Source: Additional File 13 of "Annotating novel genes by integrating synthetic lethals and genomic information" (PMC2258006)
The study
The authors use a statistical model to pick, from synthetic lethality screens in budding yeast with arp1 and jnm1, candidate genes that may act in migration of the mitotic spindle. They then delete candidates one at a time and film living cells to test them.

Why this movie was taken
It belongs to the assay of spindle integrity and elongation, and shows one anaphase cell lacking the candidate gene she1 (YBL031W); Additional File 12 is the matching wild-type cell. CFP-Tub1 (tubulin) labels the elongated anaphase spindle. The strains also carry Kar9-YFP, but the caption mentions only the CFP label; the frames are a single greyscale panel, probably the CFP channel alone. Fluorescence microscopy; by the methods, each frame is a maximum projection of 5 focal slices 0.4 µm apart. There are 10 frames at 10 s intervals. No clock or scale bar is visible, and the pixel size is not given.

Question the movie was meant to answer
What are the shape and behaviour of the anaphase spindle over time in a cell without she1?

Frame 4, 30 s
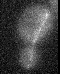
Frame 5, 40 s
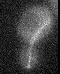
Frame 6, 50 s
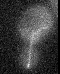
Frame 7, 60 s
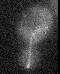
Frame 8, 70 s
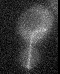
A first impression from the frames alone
After 30 s without bending, the mother half swings abruptly toward the neck while the bud pole stays fixed. Frames: the outer mother end is stable for about 30 s. It then moves along the side wall toward the neck in two large steps (30-40 and 40-50 s) and only creeps afterwards. The bud pole never leaves the bud tip, and the end-to-end distance falls by nearly a third. Established: anaphase forces normally separate the poles, and other work links She1 both to dynein inhibition and to crosslinking of interpolar microtubules. Inference: the sudden onset and plateau look more like a pulling episode or a mechanical instability than gradual weakening. Motion toward the neck would fit a mother-pole cytoplasmic microtubule pulled by dynein at the neck-side cortex or through the neck. It would also fit buckling of a soft bundle. One cell cannot separate these.

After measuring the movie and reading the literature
Mother half of one she1Δ spindle swings over
In the one filmed yeast cell lacking She1, the stretched spindle stays nearly straight for 30 s; the half in the mother cell then swings about 60 degrees sideways within a minute, mostly in the first 20 s, while the other end stays at the bud tip; what moves it is not visible.

Untested first: the cause. The movie has one she1Δ anaphase cell, no pole marker, no Kar9 channel and no dynein mutant, so nothing here can show what moves the pole.

What is seen, in 1 of 1 she1Δ anaphase cell: the spindle runs from the back of the mother through the neck to the bud tip and is nearly straight for 30 s. The mother half then swings sideways. Two trackers agree: steps of 1-2 px through frames 1-4, two steps of 5-8 px between 30 and 50 s, then slower movement to 90 s. The ends come about 29-30% closer, while the bud end stays put. Drift is at most 0.5 px and the outline is steady. The mother-end spot dims and the bud-end spot brightens at onset, so some movement in depth is likely; focus alone cannot make the new in-plane position.

Two details correct the picture. Path length falls only about 12-17%, so the spindle mostly bends. The bend also moves about 11 px from the neck into the mother, and the bud-side piece becomes a longer straight rod. The 1 wild-type anaphase cell stays straight, apart from one end-tracking miss.

Is it broken, as the caption says? Gaps of 6 px or more are excluded on the stretch tested with injected gaps. A 4-px gap is not, and frames 9-10 dip at the bend. A rounded path stays bright there, but that search is lenient. A bent spindle, continuous at this resolution, is favoured at about 60%, and a break with touching halves gets about 30%.

She1 crosslinks microtubules, and she1Δ metaphase spindles bend without dynein, while gapped breaks depend partly on dynein. Extending this to anaphase is inference; the same paper doubts a late-anaphase effect on microtubule dynamics. The pause, sudden start and path along the wall would suit a pull by dynein, or by Kar9 on the wrong pole, which S11 shows in one metaphase cell. Against a pull, no separate filament from the mother pole toward the neck is found, only haze and a shoulder beside the spindle. Passive buckling remains open. The first reader's two mechanisms stay undecided.

The source paper plots broken anaphase spindles in about 60% of she1Δ cells, pooling bent with broken, and its cartoon bends at the neck. The nearest other paper opened is PMC5584168. Left as new are only the kinematics of this one cell: an undescribed detail of a reported defect. The useful test is 3D imaging of poles and microtubules at 1-2 s in she1Δ with and without dynein or Kar9.

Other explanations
A. Rivals for the shape.
1. A real break with touching or overlapping halves, or a gap up to about 4 px (about 30%). For: authors' caption; sharp corner; dips of 0.49 and 0.43 at the bend in frames 9-10. Against: a similar dip before onset (0.49, frame 4, elsewhere); bright ridge at the bend on a rounded path; 6-px gaps excluded.
2. Tilt, focus or cell rotation alone (under 5%): outline fixed, new in-plane position; tilt may explain part of the contour loss. Remainder: other.
B. Rivals for the driver (judged separately).
3. Dynein pull on a mother-pole astral microtubule (about 40%). For: pause, sudden onset, path along the wall, plausible speed; she1Δ alters neck crossing in pre-anaphase dynein movements (PMC5732302). Against: around the mother pole there is one main peak, the spindle, and no separate second peak toward the neck, only a shoulder (frame 10). Signal on lines toward the neck is above a null taken elsewhere in the mother (6.4-16.3, null maximum 3.0-5.1), but those lines run through haze and near the spindle, so this is not evidence of a filament. The haze is diffuse.
4. Kar9/Myo2 pull on the mother pole (about 10%). For: reduced Kar9 asymmetry in she1Δ; Kar9 on both sides of one metaphase spindle in S11. Against: no Kar9 channel, wrong stage.
5. Passive buckling under compression (about 35%). For: contour mostly kept. Against: bud half straightens, bend moves, delay unexplained.
6. Vacuole or organelle crowding (about 10%). For: dark mother region deepens from 1.02-1.09 to 0.89-0.97. Against: gradual and follows onset.

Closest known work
Nearest paper opened: PMC5584168. Same: she1Δ spindles bend, collapse or break. Differs: metaphase; no elongated anaphase spindle with one pole sweeping along the mother wall. It also cites she1Δ anaphase spindles as often relying on cytokinesis for disassembly.
PMC2258006 (source, opened): same cell; bent or broken spindles scored, kinematics not.
PMC5732302 (passages opened): She1 and dynein-driven pre-anaphase spindle movement; a lead for the pull.
PMC6080947, PMC3983083: search entries only, not opened.
Not in the open collection, so not read: PMC2213616 (Gardner 2008), PMC2704154, PMC3003325 and PMC2812844 (ids tried from memory for Woodruff 2009, Woodruff 2010 and Vizeacoumar 2010).
Left as new: only the kinematics of one cell - pause, fast swing, fixed bud end, bend moving from neck into mother.

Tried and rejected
Drift, repeated frames, saturation, bleaching: not the cause. Cell shape change: none beyond noise. Wall and vacuole finders in a check hit their search limits and were not used. The ridge tracker cut the corner, so a two-segment fit was added (its wild-type part did not finish and was rerun). My first statement of "no gap" was too wide: with injected gaps it holds only for 6 px or more. Astral microtubule search by lines was confounded by haze; the angular profile found no separate peak, so none is claimed.

